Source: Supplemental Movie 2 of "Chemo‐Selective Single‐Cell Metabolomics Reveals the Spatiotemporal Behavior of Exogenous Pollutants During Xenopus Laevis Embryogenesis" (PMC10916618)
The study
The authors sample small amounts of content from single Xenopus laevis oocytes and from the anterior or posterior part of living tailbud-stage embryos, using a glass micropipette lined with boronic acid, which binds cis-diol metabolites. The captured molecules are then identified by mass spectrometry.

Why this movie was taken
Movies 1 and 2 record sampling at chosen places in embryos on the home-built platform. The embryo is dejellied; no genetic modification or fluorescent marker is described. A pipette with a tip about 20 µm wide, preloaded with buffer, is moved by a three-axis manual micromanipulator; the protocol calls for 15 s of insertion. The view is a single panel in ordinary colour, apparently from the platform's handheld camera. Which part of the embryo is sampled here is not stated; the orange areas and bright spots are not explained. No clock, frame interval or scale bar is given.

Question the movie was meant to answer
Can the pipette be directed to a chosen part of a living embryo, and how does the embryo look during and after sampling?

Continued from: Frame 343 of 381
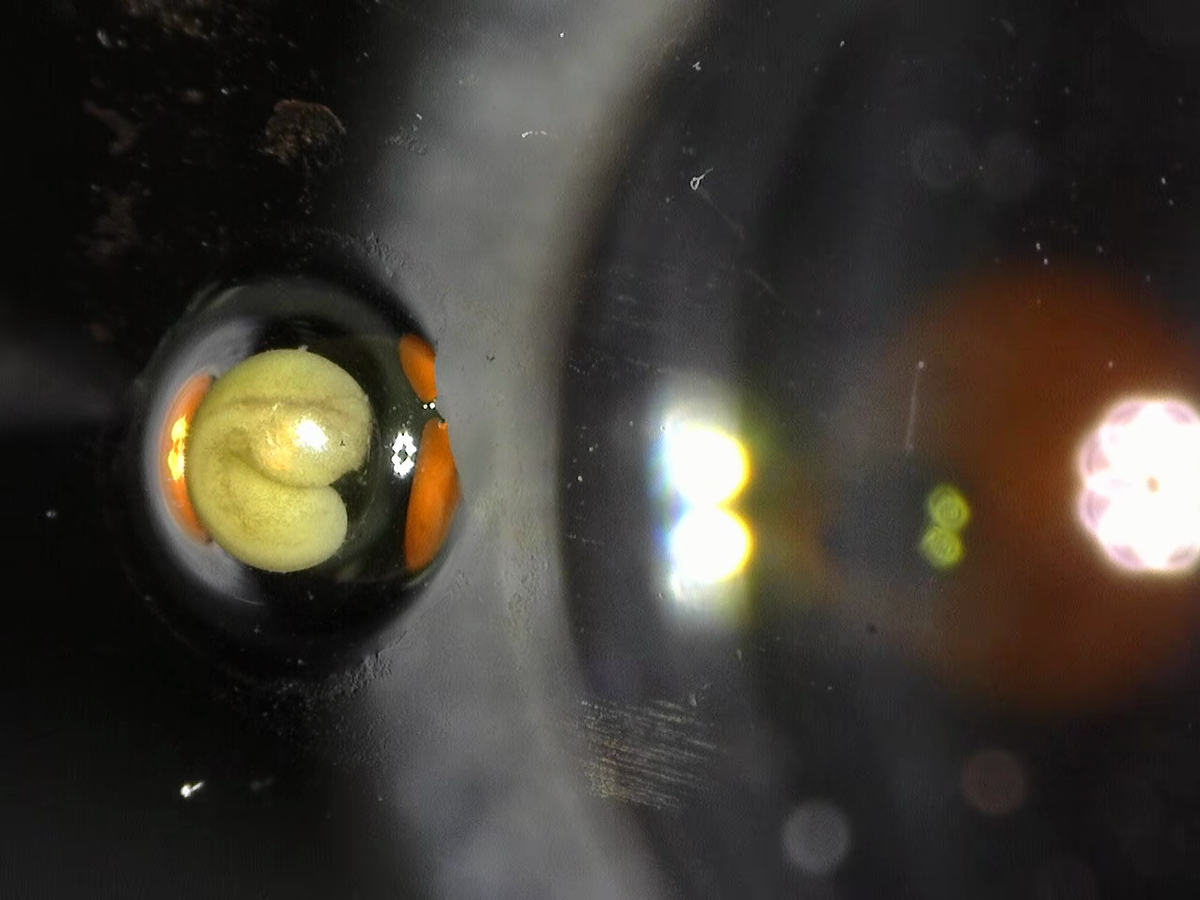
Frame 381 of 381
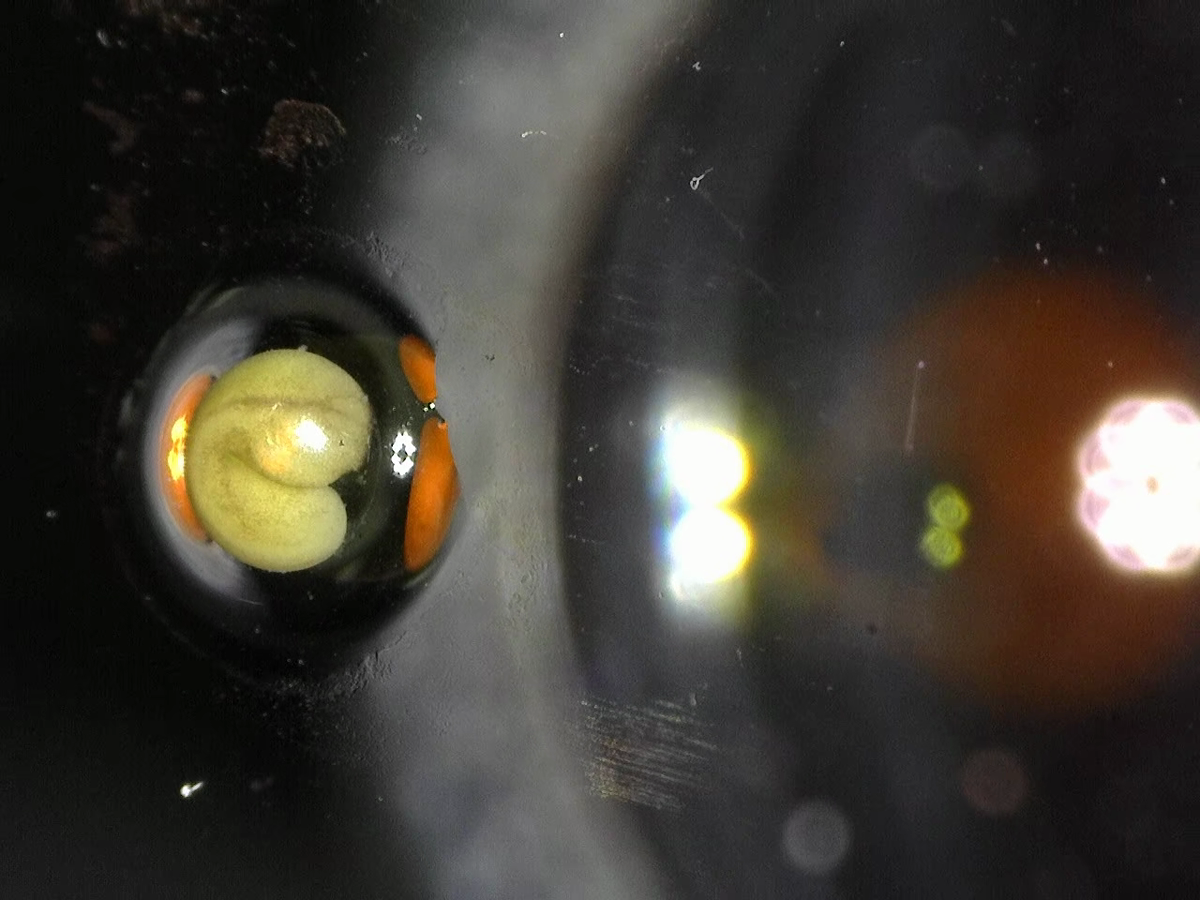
The embryo ends the movie at rest, with its curl, cleft, position and skin unchanged since the needle left. Outside the drop, the faint blurred band fades away, mirroring its appearance before the needle arrived. This supports the earlier reading that it was a reflection or shadow of the equipment.

The smooth lobe's flank shows no late gaping, bulge or yolk cloud, so its soft tissue and tensed epidermis still hold together at this scale. Repair may be continuing unseen. In other *Xenopus* embryos, actin and myosin gather at the wound edge and pull it closed over minutes, but no pucker marks that here.

Overall, the pipette was directed to a chosen flank, and the embryo responded with passive displacement, probable dimpling and release, without a visible twitch or collapse. Penetration remains an inference. Metabolite capture, the head or tail identity of the site, and later development cannot be judged from this movie.

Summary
An early *Xenopus* embryo is a soft, yolk-filled body enclosed by an epidermis, here probably still inside its vitelline envelope, and it behaves as a passive viscoelastic body. It rests, curled and intact, through frame 97. The pipette reaches the drop by frame 113 and overlies the smooth lobe's flank at frame 115. By frames 118–119 the body is pushed along, up to nearly a tenth of its width, and the skin dimples. Over the long hold the needle's shaft stays fixed while less of its end shows. The dimple deepens until about frame 140, then eases slowly, yet about half of its shading remains at frame 311. The tip is probably lodged beneath the skin, with tissue creeping around it under a sustained load. Withdrawal begins around frame 315. By frame 317 it drags the body back and pulls out the dimple, the skin or envelope lets go around frame 318, and the embryo has recoiled partway by frame 322. Through frame 381 it lies still, with no visible twitch, gaping or yolk leak. In other *Xenopus* work, calcium-triggered membrane resealing (PMC6223217) and actomyosin contraction (PMC3820245) repair wounds, but neither is visible here. Frame timing is unknown. If the planned 15 s insertion spans frames 119–314, the embryo is followed for only about 5 s after release, too short to judge closure over minutes.

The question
Partly. The pipette can be steered to a chosen flank and removed: frames 113–119 show its approach and contact, 119–314 its stay, and 315–322 its withdrawal. During sampling the embryo is displaced and stays dimpled. Afterward its curl, cleft and surface look as before, with no local mark at the sampled site, although it ends slightly displaced from its starting position (frame 381 against frame 1). Penetration is inferred from the shortening visible glass and the drag at withdrawal; the tip is never shown inside. The flank's identity as anterior or posterior is unclear. The movie shows no gross short-term damage, but it cannot show metabolite capture, wound sealing, survival or later development.

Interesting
1. Less glass shows between frames 119 and 311 while the outer shaft stays fixed, and the hollow ahead of it eases but does not vanish until the needle is pulled back (frames 315–317). This could reflect puncture followed by viscoelastic creep, tissue or envelope folding over the glass without a clean puncture, or active closure around it. Confidence in tissue deformation is good; confidence in puncture is moderate, since a changing glint could mimic the burial. Side-view imaging with a force-sensing needle, with and without myosin inhibition, would separate these.

2. The embryo returns only part of the way after release: at frame 381 it lies between its starting and pushed positions, and the drop's edge has shifted too. The displacement is clear; its cause is uncertain. Liquid surface tension or adhesion to the glass may have set the resting place. In the companion Movie 1 the embryo is pushed only about 2% of its width, so the load on the embryo differs between samplings. Repeating this in a deep bath, with tracked surface marks, would test it.

3. A thin arc bridges the cleft and moves with the body, and a similar, clearer ring surrounds the embryo in Movie 1. It is probably the vitelline envelope, though a drop edge is possible. An envelope would explain the curl, add a barrier to entry and perhaps hold leaked material close to the skin. Sampling with the envelope removed would show what it contributes.

4. The embryo shows no twitch during probable puncture. It may be too young for touch circuits, or confined. Confidence in any neural explanation is low. Staging it, touching the skin with a hair before sampling, and comparing younger and older siblings would test this.

